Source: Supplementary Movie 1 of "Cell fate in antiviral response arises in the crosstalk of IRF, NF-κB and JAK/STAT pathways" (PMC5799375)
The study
The authors combine stochastic mathematical modelling with experiments on mouse embryonic fibroblasts (MEFs). They compare how single cells and populations handle a bacterial stimulus, LPS, and a viral RNA analogue, poly(I:C), through the NF-κB, IRF3 and STAT pathways.

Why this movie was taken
It follows living cells individually during poly(I:C) treatment. The cells are MEFs stably carrying RelA-GFP, a tagged NF-κB subunit (green). Nuclei are stained with Hoechst (blue). Poly(I:C) is fluorescent (red) and is delivered by lipofectamine transfection, in liposome complexes. Single panel, confocal time-lapse at 37 °C and 5% CO2. The printed clock runs from 00h00m to 24h08m over 188 frames, so about 8 min per frame if evenly spaced (the methods say about every 10 min). There is no scale bar. The related figure uses 1 or 3 µg/ml poly(I:C); the dose in this movie is not stated. Red spots are already present in the first frame.

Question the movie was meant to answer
How is poly(I:C) distributed among the cells over time, and does the location of RelA within each cell change, when, and in which cells?

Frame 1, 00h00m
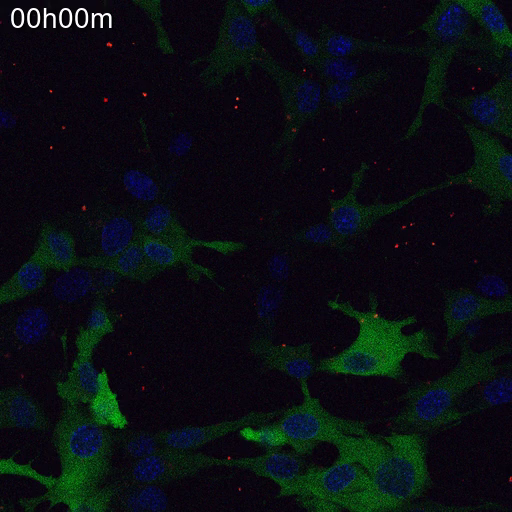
These fibroblasts hold their NF-κB in a resting state. RelA-GFP fills the cytoplasm and processes of the spread cells, and most labelled cells have nuclei with less RelA than the surrounding cytoplasm, most clearly the strongly expressing, many-armed cell in the close-up. In resting cells, IκB proteins bind RelA dimers and keep them mostly cytoplasmic. RelA levels differ widely between cells, and some Hoechst-stained nuclei have almost no visible RelA around them, probably reflecting uneven transgene expression, so responses will be readable only in some cells.

The stimulus has arrived but is barely distributed. Poly(I:C) forms sparse puncta, many over cell-free substrate, with a few at cell margins, including two on the bright cell's edge. One optical plane cannot show whether those are bound or internalised.

From other work, lipoplexes enter mainly by endocytosis, and RNA escaping to the cytosol engages RIG-I and MDA5. These signal through MAVS to IKK, which triggers IκBα degradation and frees RelA to enter the nucleus, and to TBK1, which activates IRF3. Secreted interferon then activates STATs in neighbours. Only RelA is reported here, so the movie tests whether uneven particle uptake produces delayed, cell-by-cell RelA translocation.

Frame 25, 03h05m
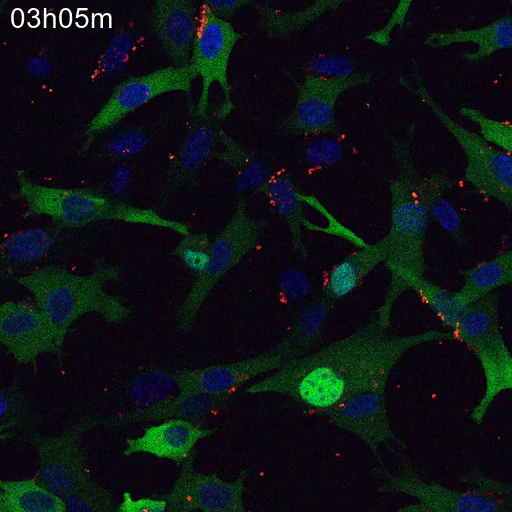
A minority of cells have now activated NF-κB, one at a time. RelA first enters a nucleus at the left by 00h38m, and a cell near the top right follows by 00h46m to 00h54m, just as a poly(I:C) particle reaches it. The large cell below is only the third, at about 1h30m; its nuclear RelA climbs to about three times the cytoplasmic level by 3 h, sparing round areas that are probably nucleoli or dense chromatin. A small cell at left joins by 1h56m and another beside a poly(I:C) cluster by about 2h20m. Most neighbours still exclude RelA, which argues against a uniform soluble trigger; each cell probably switches IKK on when enough RNA reaches its sensors. The large cell shows no return to the cytoplasm yet, whereas the top-right cell has drifted to near-equal nuclear and cytoplasmic RelA.

Poly(I:C) puncta first accumulate on bare substrate, then gather into clusters on cells and around nuclei, consistent with capture by motile cells and endocytosis. Several cluster-bearing cells still have RelA-poor nuclei, so visible particle load alone does not predict a response: endosomal escape may be limiting.

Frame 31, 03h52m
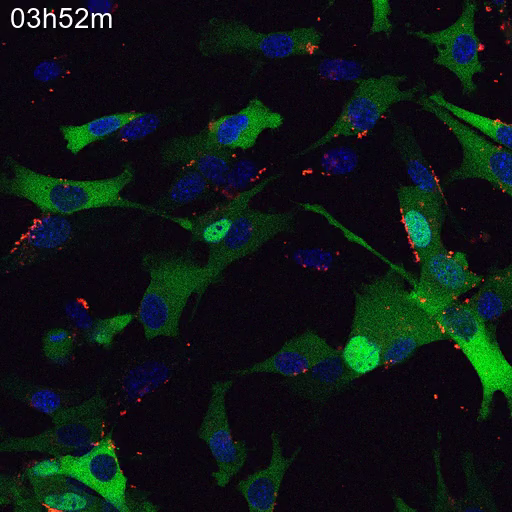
NF-κB activation persists in the early responders and spreads only slowly. The large cell keeps RelA concentrated in its nucleus even as it retracts and moves, over two hours after it began responding. The cell beside the poly(I:C) cluster and the small responder at left also hold RelA in their nuclei. IκBα is an NF-κB target, so such persistence probably means that cytosolic RNA keeps IKK active and destroys new IκBα as it is made; Hoechst and RelA alone cannot show this.

Two more RelA-rich nuclei become evident near the lower-left edge, though these cells may have arrived already activated. They touch a strongly expressing cell that still excludes RelA, so contact with a responder is not sufficient. Poly(I:C) now lines the flank of one responder, yet other labelled cells with clusters keep RelA-poor nuclei, which again favours a limiting step after capture.

Near the left edge, one cell has rounded up with its chromatin in a compact bar, most likely a metaphase plate. A contracted neighbour beside it has a RelA-rich nucleus; it may be the movie's earliest responder emerging from under an overlapping cell, but that nucleus was hidden for a time.

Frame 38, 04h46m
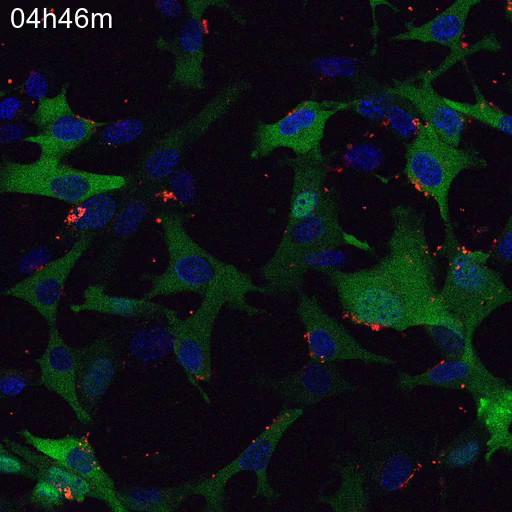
NF-κB activity is now switching off in several early responders. The large cell's RelA leaves the nucleus steadily, until nucleus and cytoplasm nearly match, about three hours after its response began. The cell lined with poly(I:C) resets faster, excluding RelA again by about 4h23m, while the small responder at left dims late and stays RelA-rich. The large cell's cytoplasm brightens as its nucleus dims, so RelA is probably exported rather than lost, although its flatter, wider nucleus may add some dilution. The likely cause is newly made IκBα, which binds nuclear RelA and carries it out.

In these cells the response is a finite pulse that ends although poly(I:C) stays on the cell, which weakens my earlier idea that cytosolic RNA was holding IKK on: either IKK signalling has waned or feedback now outweighs it. The early top-right responder differs. It has moved next to the large cell, carries puncta, and still holds nuclear RelA about level with its cytoplasm four hours after onset. The lower-left responders also remain RelA-rich, so cells are out of phase.

The rounded left-hand cell has divided into two spreading daughters with RelA-poor nuclei.

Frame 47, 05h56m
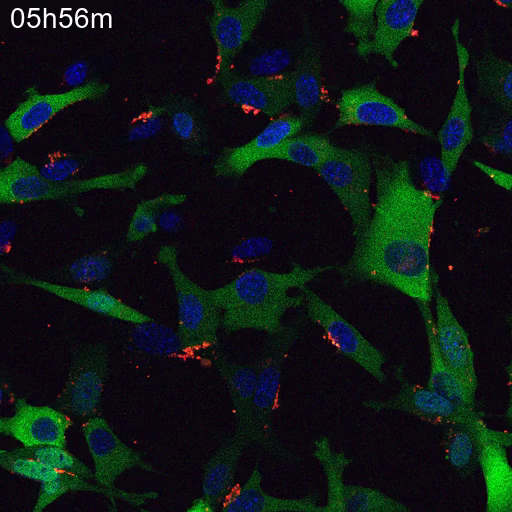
NF-κB is completing its shutdown in several early responders while other cells are on different schedules. The large cell's nucleus falls below half its cytoplasmic RelA by about 5h25m, and the small responder follows by about 5h40m to 5h56m, so export runs to full reset, as expected if new IκBα recaptures RelA. The large cell's poly(I:C) condenses into one clump at its edge, then appears as a faint, probably out-of-focus patch over the nucleus. No second RelA pulse follows yet, so either little of this RNA reaches the sensors or feedback leaves the cell temporarily refractory.

The left cell that was RelA-rich beside the dividing cell is now a thin spindle, and its response strengthens rather than starts: nuclear RelA had dipped to near the cytoplasmic level at about 4h23m, then rises again to a peak near 5h25m, a second surge without full reset. A cell at lower right shifts from excluding RelA to holding it in its nucleus, and the early top-right responder slides down past the large cell with its nucleus still RelA-rich. The lower-left responders remain RelA-rich, so pulse length differs between cells. Meanwhile the migrating fibroblasts probably sweep up the substrate puncta, which grow sparse as clusters on cells enlarge, yet many loaded cells still exclude RelA.

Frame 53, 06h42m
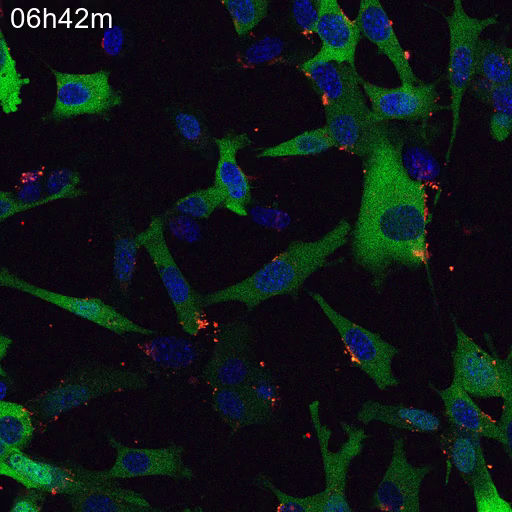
NF-κB activity stays asynchronous, and the large early responder has not fired again. The large cell excludes RelA from its nucleus throughout, more than 45 minutes after reset, although poly(I:C) gathers again at its edge and lines the flank next to an RNA-laden neighbour. The patch over its nucleus vanishes within one or two frames, so it was probably complexes passing above or below the nucleus, not RNA inside it. Spent RNA signalling or lingering feedback could each explain the silence.

Elsewhere, pulses run on different clocks. The left spindle cell's nucleus drifts toward its cytoplasmic RelA level, suggesting export has begun, while lower-left and lower-right responders remain RelA-rich; the lower-right group now includes the early top-right responder, about six hours after it switched on. Just left of the large cell, a small, elongating cell gains modest nuclear RelA from about 6h19m, possibly a weak new pulse, though shape change could contribute.

Moving cells keep redistributing poly(I:C): substrate and edge clusters gather at a cell's tip near the centre, yet that cell still excludes RelA. Contact with abundant complexes remains insufficient.

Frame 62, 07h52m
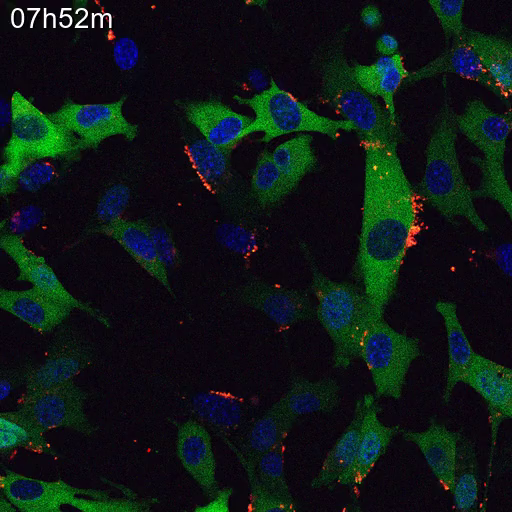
The large early responder stays refractory, or unstimulated, despite taking on far more poly(I:C). Its flank becomes heavily studded with complexes as it narrows and elongates, and more gather at its far end, yet its nucleus holds only about a third of the cytoplasmic RelA throughout, now about two and a half hours after reset. Edge-bound complexes may simply not be releasing RNA to the cytosolic sensors; persisting negative feedback could also explain the silence.

The central cell, which touches the large cell early on, begins a new NF-κB pulse: its nucleus gains RelA gradually and by 7h29m to 7h52m roughly matches the cytoplasm, as a small poly(I:C) cluster lies against the nucleus. Its puncta-bearing neighbour still excludes RelA. The lower-left responder and several lower-right cells stay RelA-rich. The small cell I called a possible weak responder now clearly excludes RelA, so that signal was either brief or a shape effect.

Near the top, a RelA-expressing cell divides: it rounds up at about 7h21m, and by 7h52m two small rounded bodies, each with its own Hoechst signal, have separated, so cells still cycle under poly(I:C).

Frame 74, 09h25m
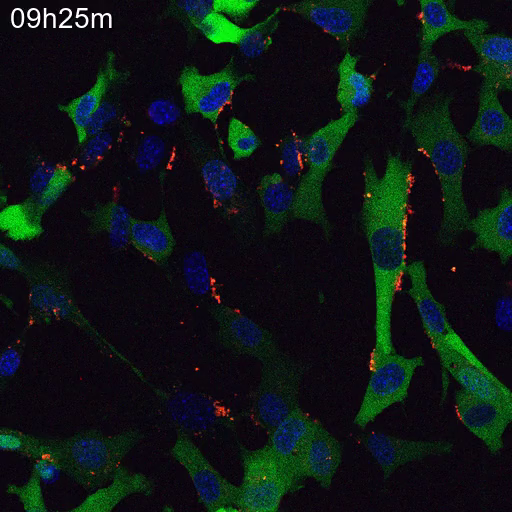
The NF-κB pulses still do not follow poly(I:C) load. The large early responder keeps RelA out of its nucleus throughout, about four hours after reset, while complexes spread from one dense patch along its flank as it draws out into a long, narrow form. Continued contact has not visibly restarted it, probably because little new RNA reaches the sensors or feedback persists. The central responder moves away with nuclear and cytoplasmic RelA nearly matched, so export may have begun.

One of the two lower-left responders now appears to die. Its RelA-rich nucleus lies under a poly(I:C) cluster at 8h54m, then between 9h10m and 9h25m it shrinks to a small rounded remnant that leaves its neighbour's side. Apoptosis is likely, and in other mouse embryonic fibroblasts cytosolic poly(I:C) can kill cells (PMC3129316), but no death marker is present. Its partner keeps nuclear RelA.

Two divisions are also visible. The top daughters re-spread with RelA-poor nuclei. A strongly expressing, many-armed cell rounds up by 8h31m, shows a metaphase plate to 8h39m and separates into two at 8h47m; one daughter is left as a small compact cell and the other settles beside a poly(I:C)-laden nucleus. At left, a strongly expressing cell retracts around an RNA-bearing neighbour, shedding cytoplasmic fragments; this could be early death or motility-related contraction.

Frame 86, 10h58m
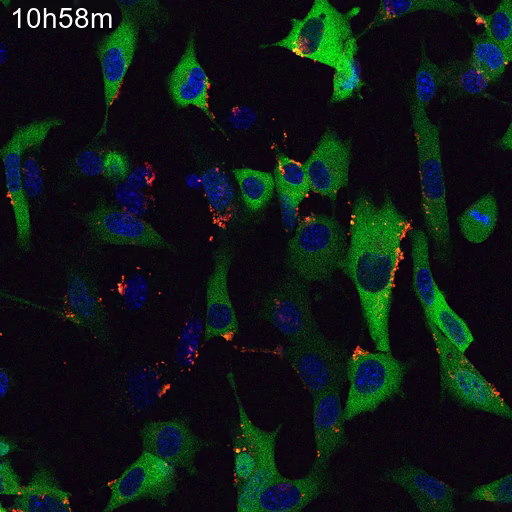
NF-κB is mostly off across this population now, even though poly(I:C) keeps accumulating on and around the cells. The large early responder shortens and broadens but still excludes RelA, more than five hours after reset. A strongly expressing cell near the top gathers complexes at one end and then beside its nucleus, and a small cell near the centre, probably a daughter of the 8h47m division, becomes rimmed with them, yet both exclude RelA. This again points to poor RNA release or weak sensing, although feedback may also contribute in the large cell.

Some cells do hold nuclear RelA. The lower-right spindle cell is the early top-right responder, so its response has lasted about ten hours with nuclear RelA near or slightly above the cytoplasmic level, while internal puncta dot its cytoplasm; feedback has not reset it. A small nucleus near the bottom, beside puncta, is also RelA-rich and may be a new responder or one that moved into view.

The compact daughter cell near the centre re-spreads with a RelA-poor nucleus. A cell at the right edge rounds up with its chromatin in a metaphase plate, so the population still divides under poly(I:C). At lower left, strongly Hoechst-stained remnants persist where the responder shrank, consistent with death. On the left, the retracted cell remains small and fragmented, so death there is still possible.

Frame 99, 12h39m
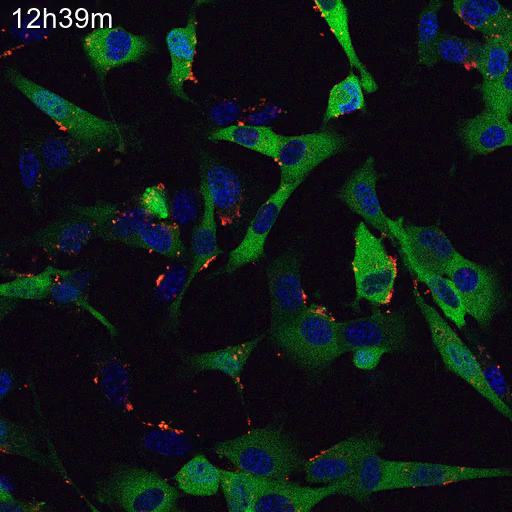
New NF-κB pulses are still starting about half a day into treatment. A poly(I:C)-flanked cell near the top, which excluded RelA at 10h58m, gains nuclear RelA from about 11h14m until it exceeds the cytoplasm by 12h08m. It had carried complexes beforehand, so its delay probably reflects slow RNA escape, although interferon priming of its sensors could also contribute. A small cell wedged among others at the bottom shows strong nuclear RelA as it rounds near 12h08m to 12h23m; a clear nuclear outline and dark nucleolus-like spot argue against mitosis. The puncta-bearing cell nearby crawls upward without resetting, and the lower-right spindle cell, now about 12 hours into its response, also stays on. A RelA-rich spindle cell appears at left, perhaps already activated on entry.

The large early responder contracts sharply with complexes around its rim, yet its nucleus remains below its cytoplasm in RelA.

The metaphase cell divides by 11h14m into daughters that spread with RelA-poor nuclei. Below the large responder, another cell rounds up by 12h08m with increasingly compact chromatin, probably in mitosis; its apparent nuclear RelA is therefore unreliable. The fragmented cell on the left is now compact and puncta-studded, so death remains plausible there.

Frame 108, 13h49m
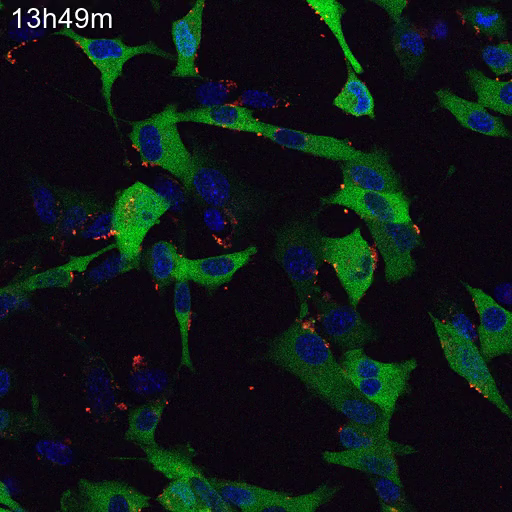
Two more NF-κB pulses end here. The spindle cell that came in from the left with a RelA-rich nucleus clears it progressively and excludes RelA by about 13h41m, with poly(I:C) still at its edge. The puncta-bearing crawler near the bottom also resets, clearly by 13h49m. This fits IκBα-driven export outweighing IKK while complexes persist. The top poly(I:C)-flanked cell and lower-right spindle cell remain on, so pulse length still varies widely.

In the large early responder, nuclear RelA now looks closer to the cytoplasmic level; this could be a weak second entry, but only a thin sliver of nucleus lies in the plane of this contracted, thick cell, so that is uncertain.

My death reading for the compact left cell was wrong: it re-spreads within about 30 minutes, carrying poly(I:C), although its nucleus is too indistinct to score. The rounded cell below the large responder was in mitosis. At 12h54m it forms two joined lobes with a notch between them, each holding a daughter nucleus, but the notch is lost by about 13h18m and both RelA-poor nuclei settle side by side in one spreading cytoplasm, as if a cleavage furrow had formed and then regressed.

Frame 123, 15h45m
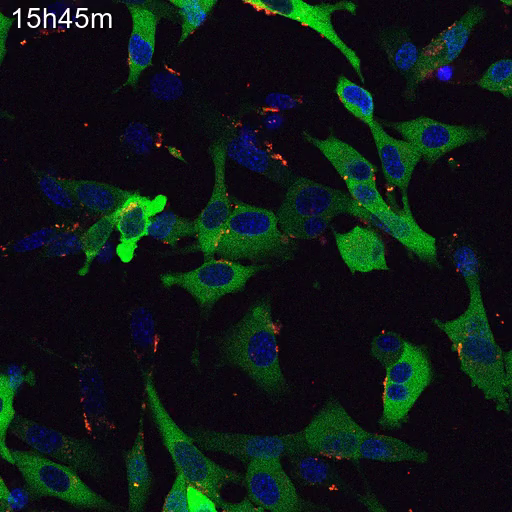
NF-κB stays off in most of these fibroblasts, but a reset cell may be firing again. The puncta-bearing crawler near the bottom regains nuclear RelA from about 14h27m, as expected if IκBα feedback wanes while RNA still signals; its narrowing shape could contribute. Just right of bottom centre, another cell's nucleus becomes RelA-rich from about 14h12m, probably a new pulse. The top responder stays on. The lower-right spindle's long response finally weakens, its nucleus slipping somewhat below the cytoplasm while still RelA-richer than its neighbours until about 15h14m, when a RelA-excluding cell crosses it and its identity becomes uncertain.

In the large early responder, nuclear RelA lies near half the cytoplasmic level at 14h43m to 15h06m, weakening my second-entry reading; by 15h45m its nucleus is out of focus.

Poly(I:C) is also lost: in the central group, a RelA-excluding cell migrates away, apparently leaving a complex-bearing scrap of cytoplasm behind.

The compact left cell, having re-spread, contracts again into bright lobes around a RelA-poor, uncondensed nucleus, so death is unproven. The two daughter nuclei still share one cytoplasm, so cytokinesis probably failed. A dim cell beside them divides more normally, with a metaphase plate at 14h43m and two daughters by 14h58m; one daughter settles against the binucleate cell.

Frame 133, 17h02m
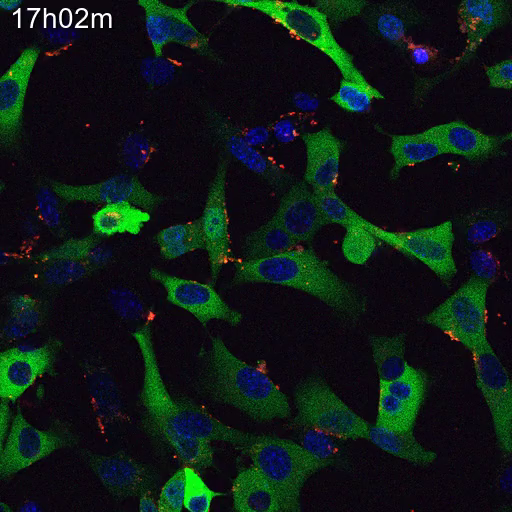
NF-κB is still starting new pulses after 16 h, against a mostly RelA-excluding background. The central spindle cell keeps nuclear RelA at about a third of the cytoplasmic level through 16h47m, roughly matches the cytoplasm at 16h55m and exceeds it by about half at 17h02m, with dark round spots that are probably nucleoli. That fifteen-minute switch fits abrupt IκBα loss and RelA import. Poly(I:C) lines this cell's flank and foot, and its small left neighbour, also touching complexes, holds modest nuclear RelA, yet the broad neighbour touching the same cluster excludes it, so cytosolic release or sensing probably still decides who fires.

The two daughter nuclei remain in one cytoplasm with no visible furrow, strengthening the case for failed cytokinesis; the third nucleus against them belongs to the dimmer daughter that settled there. The large early responder rounds into a smooth mass with no nucleus in focus, so its RelA cannot be scored.

Near the upper right, poly(I:C) gathers around a small, intensely Hoechst-stained nucleus as a loaded neighbour moves off. Its compact chromatin suggests a dying cell, but its cause is unknown. The left cell contracts further, with death still unproven.

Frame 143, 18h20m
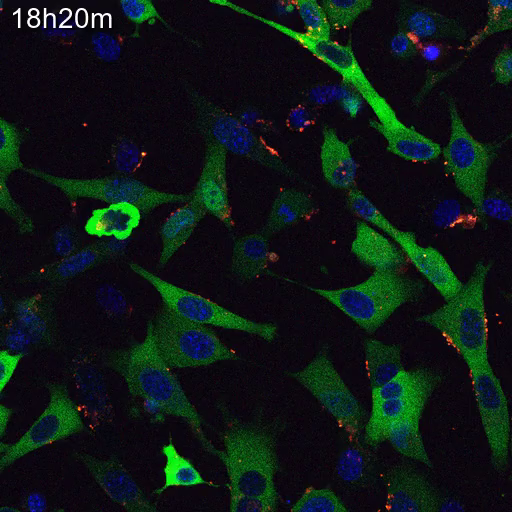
The central spindle cell's NF-κB response is a sustained pulse: RelA stays concentrated in its nucleus, at about 1.5 to 1.7 times the cytoplasmic level, through 18h20m, nearly an hour and a half after onset. IKK activity probably still outweighs IκBα resynthesis in this cell. The broad neighbour that shared its poly(I:C) cluster migrates away still excluding RelA, and other strongly expressing cells lined with complexes also stay off, so contact still does not determine response.

The large early responder, which remains the smooth mass, begins to spread again, which argues against terminal rounding; its nucleus remains out of view. The two daughter nuclei still share one spreading cytoplasm, consistent with a binucleate cell. The left cell now forms a lobed rim around a RelA-poor centre, so prolonged blebbing or death is possible.

A dim central cell's chromatin becomes compact and irregular by 18h20m, perhaps entering mitosis. Near the top, a small bright cell shrinks to a faint patch within about an hour, suggesting death or detachment from the imaged plane.

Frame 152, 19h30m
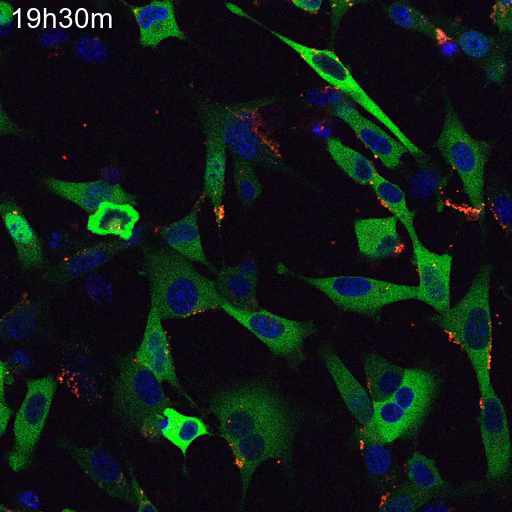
The central spindle cell's NF-κB pulse is still at full strength: its nucleus holds about 1.5 to 1.8 times the cytoplasmic RelA through 19h30m, two and a half hours after onset, although the cell draws out and its nucleus narrows. Its small lower-left neighbour, in contrast, goes from near-matched to RelA-poor, as IκBα-driven export would produce, so adjacent cells end their responses separately while poly(I:C) packs at the spindle's foot. A RelA-rich cell enters from the left edge, apparently already activated.

The large early responder spreads angularly; a nucleus reappears beside complexes with RelA below the cytoplasm, giving no sign of a second pulse, though its nucleus was out of focus for about three hours beforehand.

The dim central cell was entering mitosis: its chromatin forms a plate-like bar from about 18h28m, splits into two sets by 18h59m, and small RelA-poor interphase daughters follow, one of them moving up beside the spindle. Near the top, a poly(I:C)-ringed nucleus becomes small, bright and irregular from about 19h06m, suggesting apoptosis, although mitosis is possible and little RelA is visible to score. The lobed left cell's fate remains unresolved.

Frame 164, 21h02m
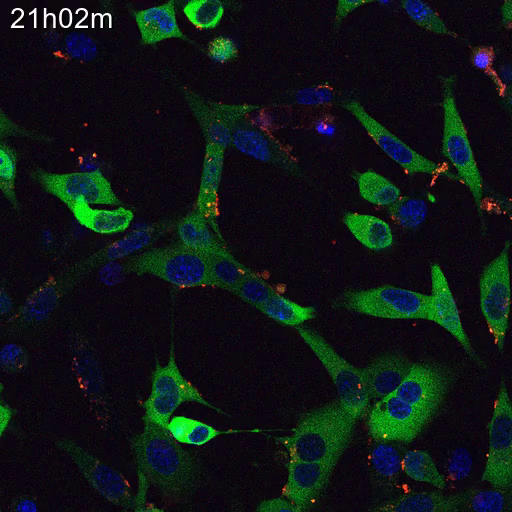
The central spindle cell completes one NF-κB pulse and starts another. Nuclear RelA begins to fall at about 19h45m, drops below half the cytoplasmic level by 20h08m and reaches about a quarter by 20h16m, roughly three hours after onset, as expected if IκBα feedback wins. It stays out for only about half an hour: at 20h55m RelA is returning, and by 21h02m nucleus and cytoplasm match again, in the same nucleus. Poly(I:C) remains along its lower body, so persisting RNA could have restarted IKK as feedback waned. The two onsets are four hours apart, slower than the 1.5 to 2 h RelA oscillations described under TNF (PMC13325521).

The large early responder becomes teardrop-shaped with RelA still below the cytoplasm. Its complexes are no longer evident by 20h16m, so they were shed, internalised or left the focal plane. Near the upper right, a dim cell beside the compact nucleus holds nuclear RelA until it leaves the field, and the left-edge responder also stays on.

That compact nucleus stays small, bright and poly(I:C)-wrapped for over 90 minutes, favouring death over mitosis. The lobed left cell smooths into a crescent at 21h02m around a RelA-poor nucleus without truly spreading, so reversible blebbing is likely.

Migrating cells keep dividing the poly(I:C): a RelA-excluding spindle cell extends its tip into part of a complex-laden strand. The binucleate cell still excludes RelA.

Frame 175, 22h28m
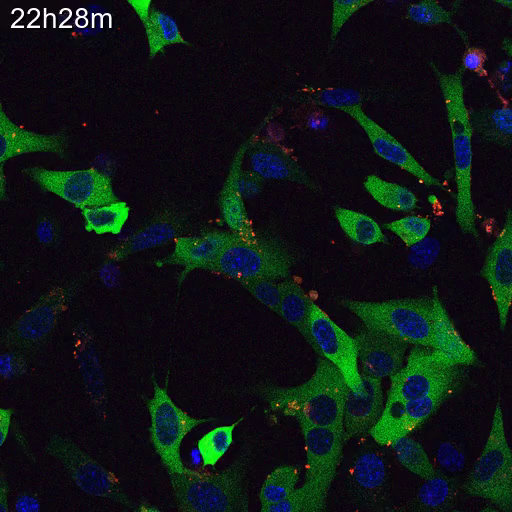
NF-κB remains off in most cells, but the central spindle cell is in a clear second pulse. Its nucleus passes the cytoplasmic RelA level by about 21h10m and stays around 1.2 to 1.4 times that level through 22h28m, with dark spots that are probably nucleoli. Poly(I:C) packed at its foot could still feed IKK after IκBα feedback waned. The cell shortens and thickens meanwhile, but the rise began while it was still long and narrow, so shape alone is an unlikely cause. A pair of nuclei at bottom centre stays strongly RelA-poor while complexes gather at that cell mass's margin, so capture still does not predict activation.

The large early responder stays teardrop-shaped and nearly stationary, with nuclear RelA around half the cytoplasmic level, so it has not fired again. A different, strongly expressing, RelA-excluding cell at lower left withdraws its long process and becomes compact; a small, dense Hoechst body appears at its rear by 21h57m, probably a dying neighbour's nucleus or debris.

Another strongly expressing, RelA-excluding cell extends along the central chain to the lower group. The left cell becomes lobed again by 21h18m, supporting reversible blebbing. The two poly(I:C)-associated compact nuclei at upper centre and upper right persist, consistent with death.

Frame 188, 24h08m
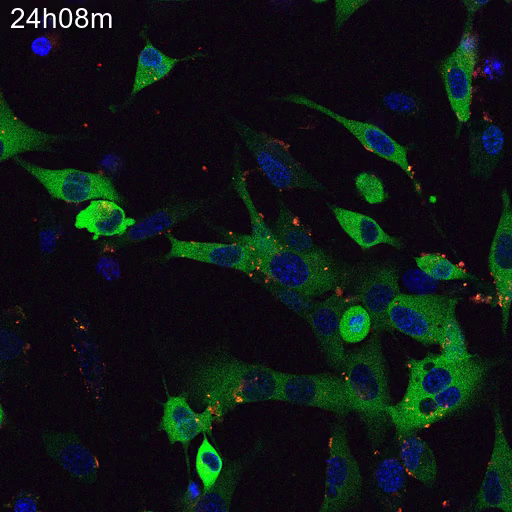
NF-κB ends the day off in most of these fibroblasts. The large early responder, still a small teardrop beside the upper chain, excludes RelA at 24h08m, more than 18 h after reset. The central spindle's second pulse lasts past 23h30m and then fades to about the cytoplasmic level by 24h08m; overlap with its neighbours makes the last values less reliable, so full reset is not shown.

The RelA-poor paired nuclei below the chain turn side by side as their cytoplasm stretches into a bridge; poly(I:C) gathers next to one nucleus without activating it, so RNA release or sensing still looks limiting.

The strongly expressing chain cell shortens gradually, then rounds between 23h53m and 24h08m. RelA spreads into its compacted chromatin region, probably because the nuclear envelope breaks down at mitotic entry, so this is not evidence of NF-κB activation.

The lower-left spindle's RelA looks nearly matched only as it contracts, so that is uncertain. The bright compact cell beside it, still RelA-excluding, elongates away from the dense Hoechst body.

At upper right, fragmented Hoechst bodies beside poly(I:C) suggest apoptosis. The upper-central compact nucleus disappears by 23h14m, fitting detachment of a dead cell. The left cell keeps blebbing.

